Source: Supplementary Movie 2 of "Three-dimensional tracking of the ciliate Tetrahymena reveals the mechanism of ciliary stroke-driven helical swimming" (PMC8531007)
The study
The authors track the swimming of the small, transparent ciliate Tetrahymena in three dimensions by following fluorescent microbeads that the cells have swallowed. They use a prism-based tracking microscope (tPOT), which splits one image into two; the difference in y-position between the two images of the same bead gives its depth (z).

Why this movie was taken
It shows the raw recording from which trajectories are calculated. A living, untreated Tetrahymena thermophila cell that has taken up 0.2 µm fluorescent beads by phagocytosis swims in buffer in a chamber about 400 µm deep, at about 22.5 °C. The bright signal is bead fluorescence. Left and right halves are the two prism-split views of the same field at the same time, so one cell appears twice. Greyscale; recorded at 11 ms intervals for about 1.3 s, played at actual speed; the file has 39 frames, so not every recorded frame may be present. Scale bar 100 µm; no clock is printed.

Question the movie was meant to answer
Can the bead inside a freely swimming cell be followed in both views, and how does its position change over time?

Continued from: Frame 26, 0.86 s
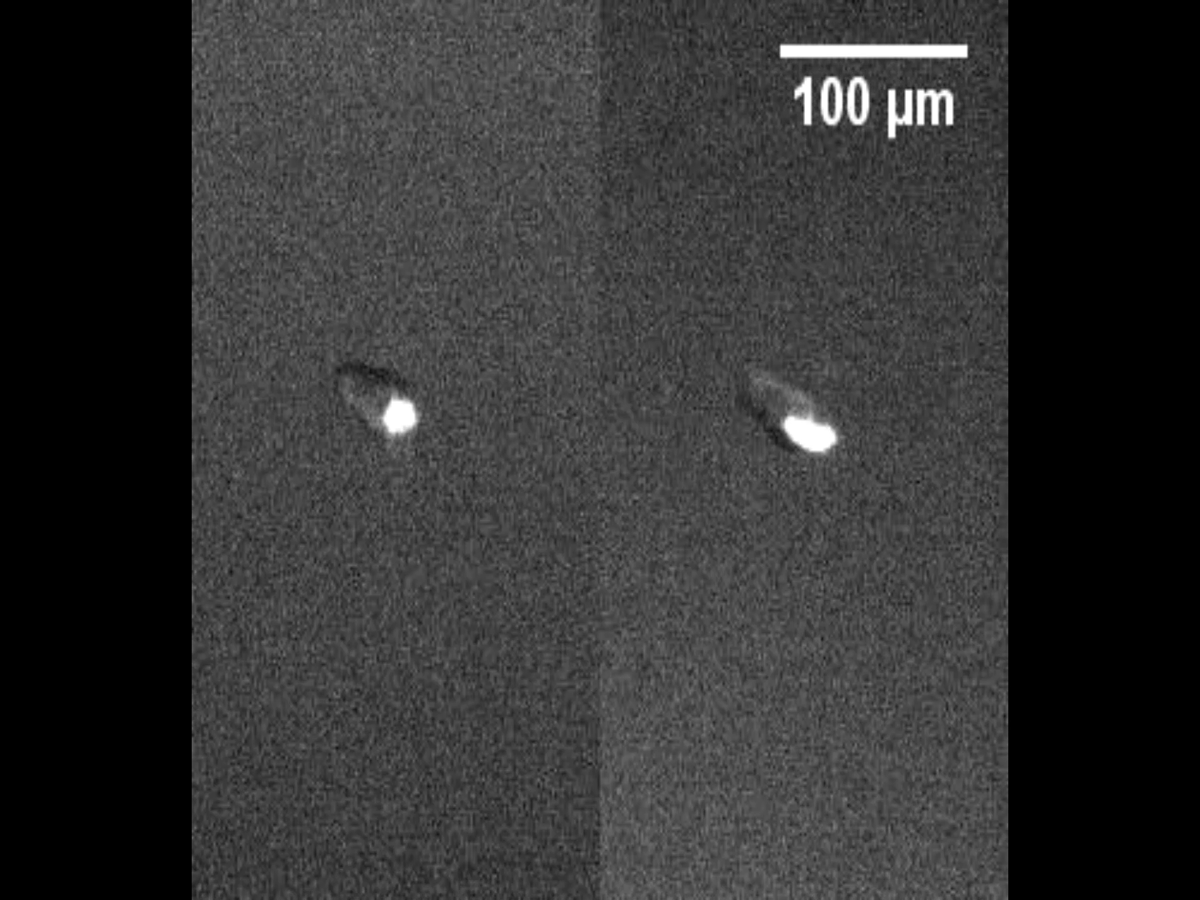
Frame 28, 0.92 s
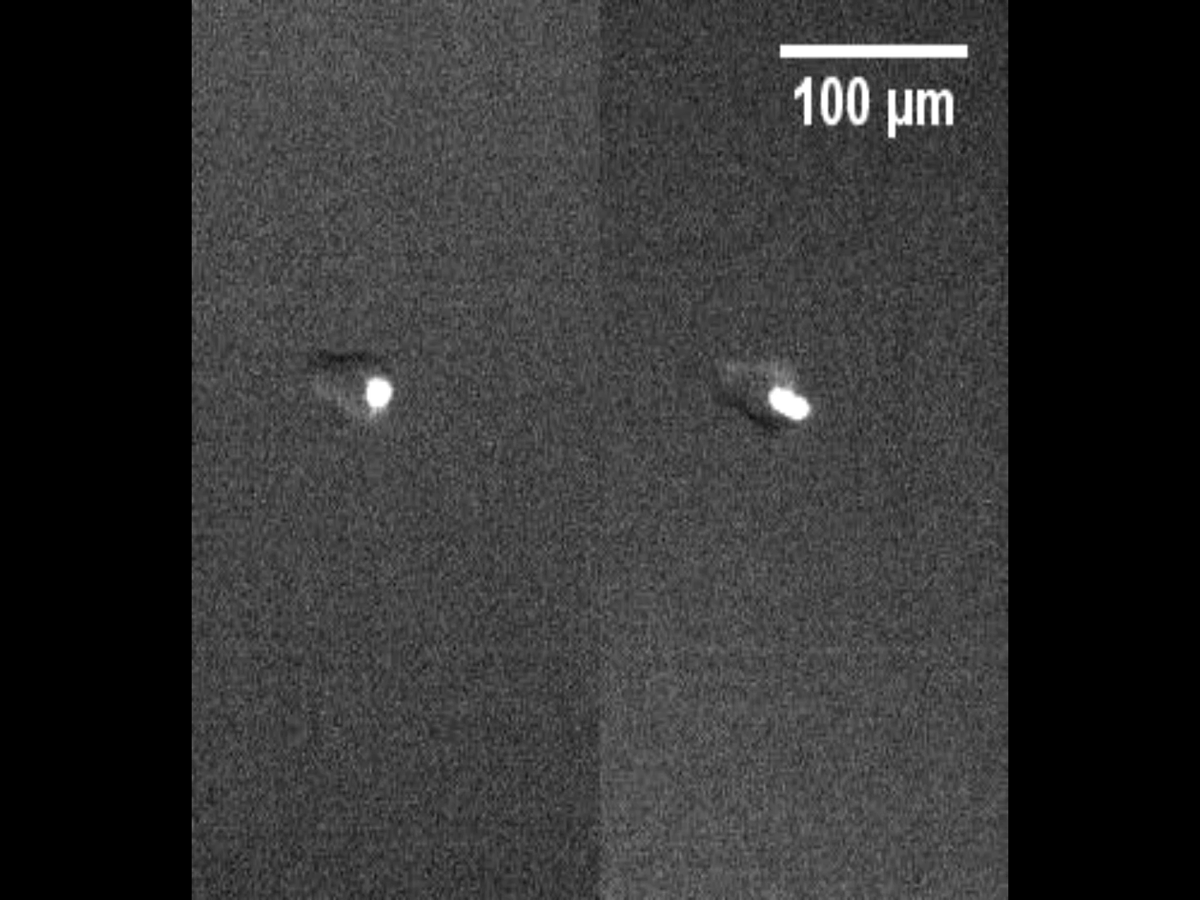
The cell's rear is now swinging strongly into the second bend, repeating the phase between 0.31 and 0.38 s. The beads' course turns to roughly 45–50° from its original direction. The anterior moves a little farther sideways than the beads, and the lean increases to roughly 70–75°, with the exact axis uncertain because the front edge is faint. The rear is still bending to catch up with the front, as expected if off-axis ciliary torque is carried around by a rolling body.

The beads' height mismatch falls further, from about 7 to 4 µm, and the spots shrink, so the depth reversal suspected at 0.86 s now looks real. In-plane speed eases to near 230 µm/s, as it did in the first cycle, probably because more of the motion points through depth rather than because thrust is failing. The cargo makes no clear midline crossing, so axial rotation remains inferred.

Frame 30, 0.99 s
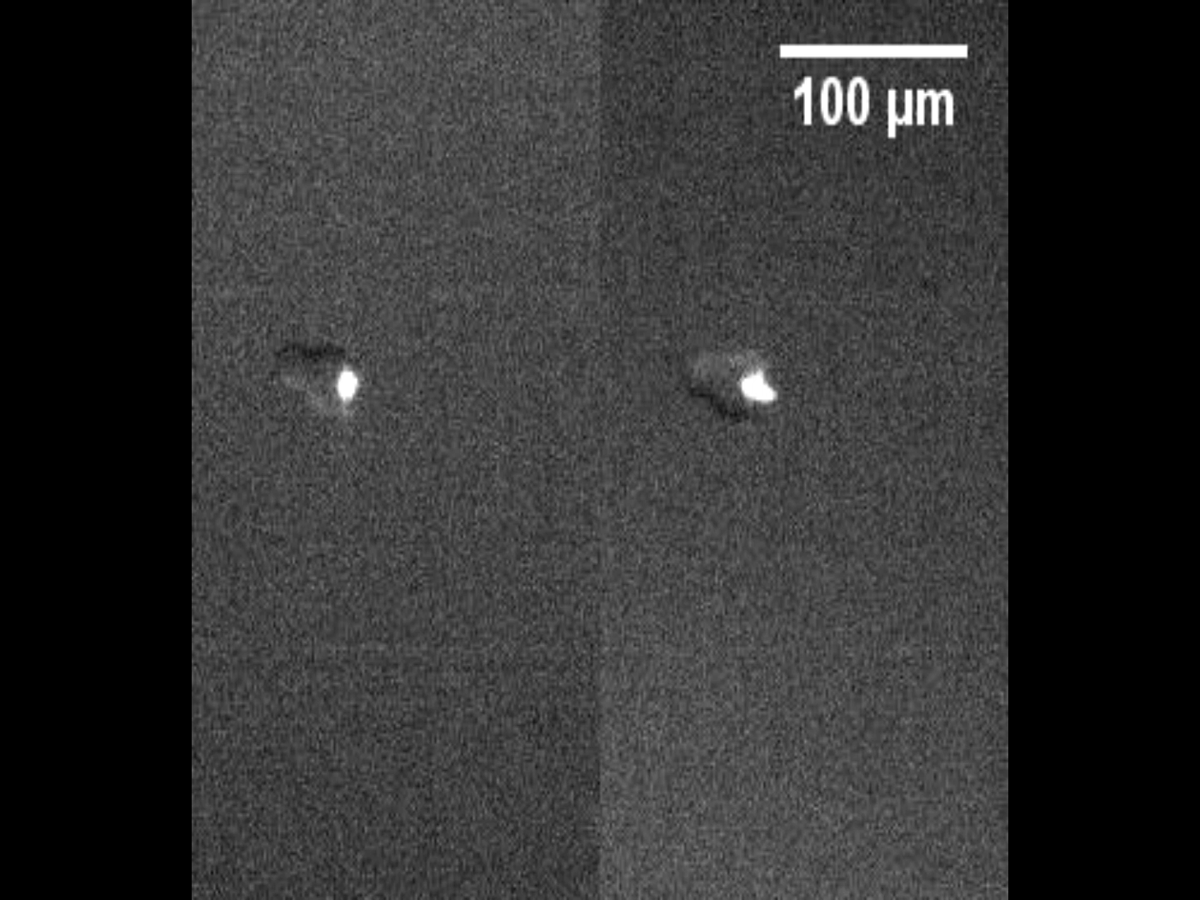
The cell's rear has now caught up with its front in the second bend, so the body travels almost along its own long axis. The beads' course turns another 25–30°, to roughly 75° from its original direction, while the lean holds around 70–75°. Ciliary torque seen in the image plane has probably weakened, as expected if a rolling body is carrying it toward the depth direction. The same catch-up occurred at 0.38–0.41 s, about 0.58 s earlier, although the lean is somewhat larger this time.

The beads' height mismatch falls from about 4 to 1 µm and both spots become more compact, so the depth reversal continues as in the first cycle. The beads cover about 18 µm in even steps, near 255 µm/s, so thrust persists. The body keeps roughly its initial length, so no strong tilt out of the plane is resolved, though its front edge is faint. The cargo changes shape without clearly crossing the midline, so axial rotation remains inferred.

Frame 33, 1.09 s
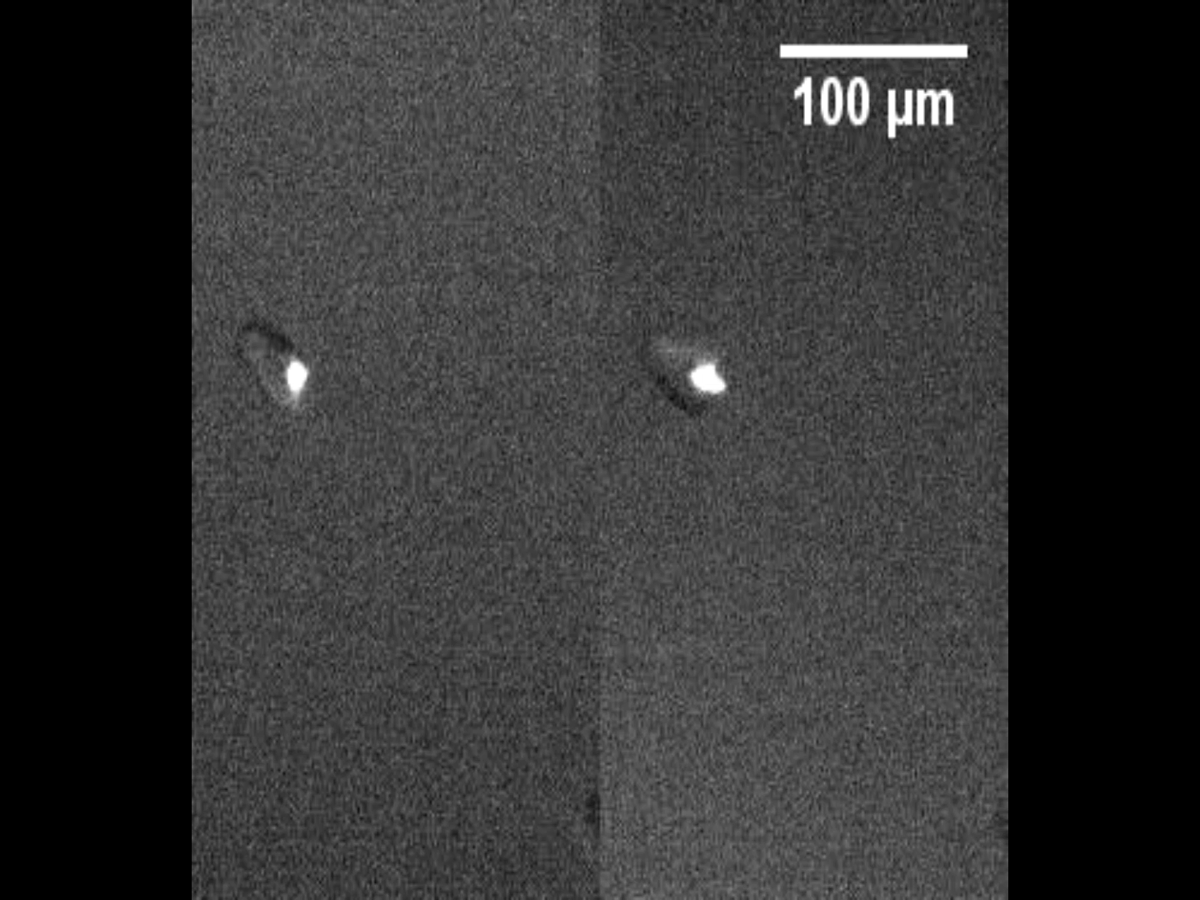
The cell begins its second return swing, so the turn that tilted it has reversed in the image plane. Through about 1.06 s it travels nearly along its axis; then the anterior moves forward more than the beads but less to the side, and the long axis rotates back roughly 15–20° in both views. The beads' course meanwhile reaches about 85° from its original direction, leaving the body oblique to its rear's path again. This matches 0.48–0.51 s, after about 0.6 s, but here both views agree. Ciliary torque carried around by a rolling body would produce this reversal at a fixed point in each turn, so separate steering events become still less likely.

The beads cover about 27 µm in even steps, near 265 µm/s, so thrust persists through the reversal. Their height mismatch stays near 1 µm, as expected if depth is passing an extreme. The cargo stays on the outer flank, so axial rotation remains inferred.

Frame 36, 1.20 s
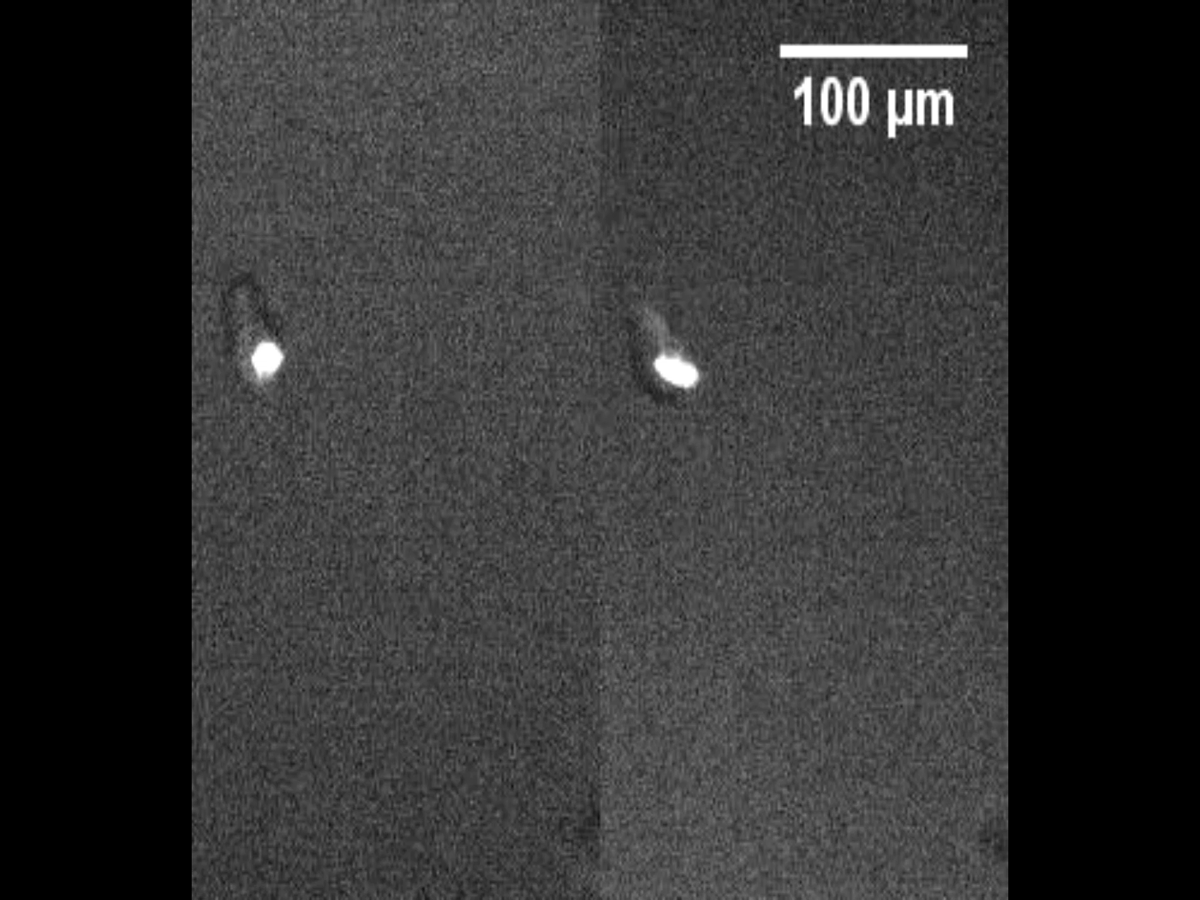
The cell is well into its second return swing, and its rear is starting to follow. The anterior moves about 15–20 µm toward the original course with less sideways motion, while the beads still go mostly sideways. The long axis therefore rotates back roughly 20–25° in both views. The beads' forward steps then lengthen, most clearly in one view, so the rear's course begins to straighten, to about 60° at the end, with the same lag as before.

This repeats the state at 0.58 s, about 0.6 s later. In-plane speed falls to about 170 µm/s and height mismatch grows from 1 to about 5 µm. Depth change has resumed and may account for some of the slowing, which again falls on this half of the turn and is much weaker on the other. Its return at the same phase strengthens the case that a rolling body carries ciliary torque around a helix. Glare hides the cargo's edges, any shift across the posterior is within error, and no full turn is seen.

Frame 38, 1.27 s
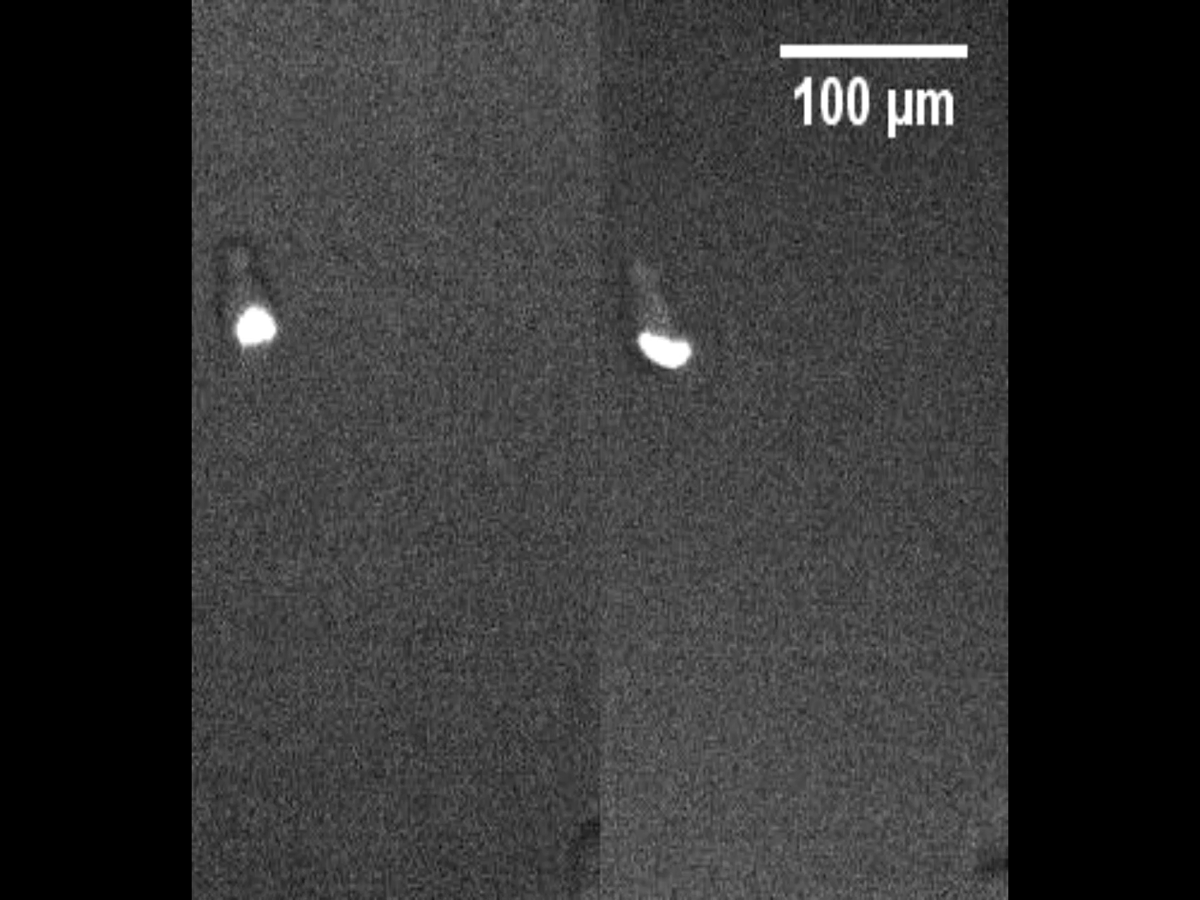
The cell's rear now follows its front through the second return swing, closing the second cycle. The beads' course, still mostly sideways at 1.20 s, comes back to roughly 20–25° from its original direction. The long axis rotates about another 10–15°, leaving body and travel within about 10° of each other. The cargo advances about 14 µm in one view and 10 µm in the other, its height mismatch nearly doubles from about 5 to 9 µm, and both spots enlarge, so depth is changing again.

Each of these matches 0.65 s, about 0.6 s earlier. Sideways swing, lag of the rear and depth have now repeated together. The depth signal runs about a quarter-cycle out of step with the sideways motion, which is what a helix gives and a flat, side-to-side path does not. This best fits an obliquely held cell whose roll carries ciliary torque around a helix, covering roughly 135 µm of in-plane path per turn. The beads remain trackable in both views, but absolute depth and handedness need calibration, and the blurred posterior cargo still does not show the roll directly.

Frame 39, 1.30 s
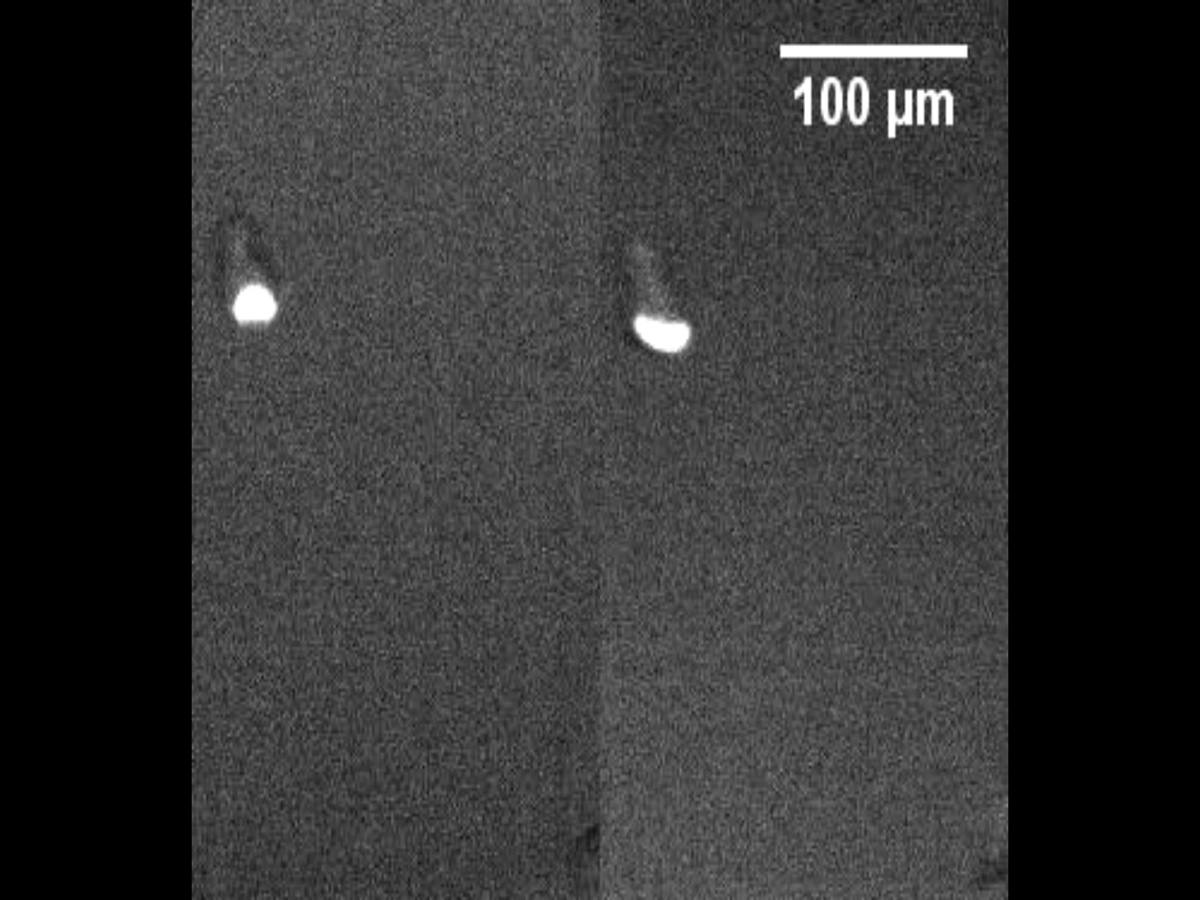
The cell has finished its second return swing and is swimming nearly straight, with the torque seen in the image plane close to zero. The anterior and the beads both move almost directly along the original course, so the lean holds near 20° within error. The rear's course straightens from roughly 20–25° to about 3–10°. This matches the interval between 0.65 and 0.72 s, again about 0.6 s earlier, as expected if a rolling body is carrying ciliary torque through the depth direction. A third lean is not clearly under way.

The beads advance about 9 µm in one view but only 7 µm in the other, averaging near 230 µm/s, so in-plane speed recovers as before. Their height mismatch widens to about 12 µm, so depth is still changing. It already exceeds the 10 µm peak of the previous cycle, while the opposite extreme rose by only about 1 µm, so any drift in depth is small and defocused spots limit how well it is known. The roll is still inferred, about two cycles in.

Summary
The Tetrahymena cell swims by ciliary thrust, and because viscosity prevents coasting, its path follows ciliary force and torque almost instantly. Swallowed beads, probably packed in one or more posterior vacuoles, serve as the tag. The cell swims tapered end first throughout. The anterior begins leaning to one side by 0.17 s, and the rear bends after it from 0.31 to 0.48 s. The body swings back at about 0.5–0.65 s, and the rear straightens by 0.72 s. The same sequence repeats from 0.72 to 1.30 s, with a period near 0.58 s. Body and course swing about a mean path that lies roughly 40° from the starting direction.

Depth-related height mismatch between the views repeats too, from about 0–1 µm at 0.38–0.51 and 0.99–1.09 s to 8–10 µm at 0.17 and 0.75 s, and is still rising at about 12 µm at 1.30 s. It runs about a quarter-cycle out of step with the sideways motion, as in a helix and unlike a flat wave. After a slow start near 100 µm/s, in-plane speed varies between roughly 150 and 275 µm/s, probably largely as motion tilts through depth. The best explanation is a rolling body that carries off-axis ciliary torque around a helix, as known from other work on this ciliate (PMC12517402). The roll itself is inferred.

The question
The movie clearly shows that the swallowed beads can be followed in both views: they stay visible from 0.00 to 1.30 s as they trace about 290 µm of path in the image plane, ending about 245 µm from the start (distances allow for the file being squeezed sideways). Their position advances along a repeating wave, about 135 µm of in-plane path and 115 µm of net progress per cycle, with a sideways swing of roughly 18 µm either side of the mean path. Compare 0.31 with 0.92 s, and 0.72 with 1.30 s.

The change in depth is answered only partly. The height mismatch between views (about 4, 4, 10 and 12 µm in the frames above) rises and falls with the swing, but absolute depth, true pitch, three-dimensional radius and handedness need calibration. Large, saturated, defocused spots also limit how precisely their centres can be found. Only two cycles of one cell are seen.

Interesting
1. The cargo lies toward the outer flank near 0.38–0.48 and 0.99–1.09 s and is never clearly seen on the opposite flank. The cell may roll once per helical turn, keeping the same side outward. Low confidence: the offset is only a few micrometres, glare shifts the spot's apparent position, and no clear return to the midline can be measured. Test by labelling the oral apparatus or using two separated tags, imaged faster.

2. The anterior leads each bend and the rear's course follows roughly 0.05–0.1 s later, so posterior cargo traces a different path from the front or centre. The lag is clear in both cycles; its effect on measured helix radius is a guess. Test by tracking front, centre and beads together, and comparing cells with cargo at different positions.

3. The mean path turns by about 12° between the first and second cycles, and the second lean reaches about 75° against roughly 65° in the first, while the period barely changes. The helix axis may be curving, perhaps through modest steering, uneven ciliary force or flow near a wall. The turn of the bead path is well measured; its cause is a guess from two cycles. Test with calibrated 3D tracks over many turns, at known distances from the walls, alongside ciliary-beat imaging.

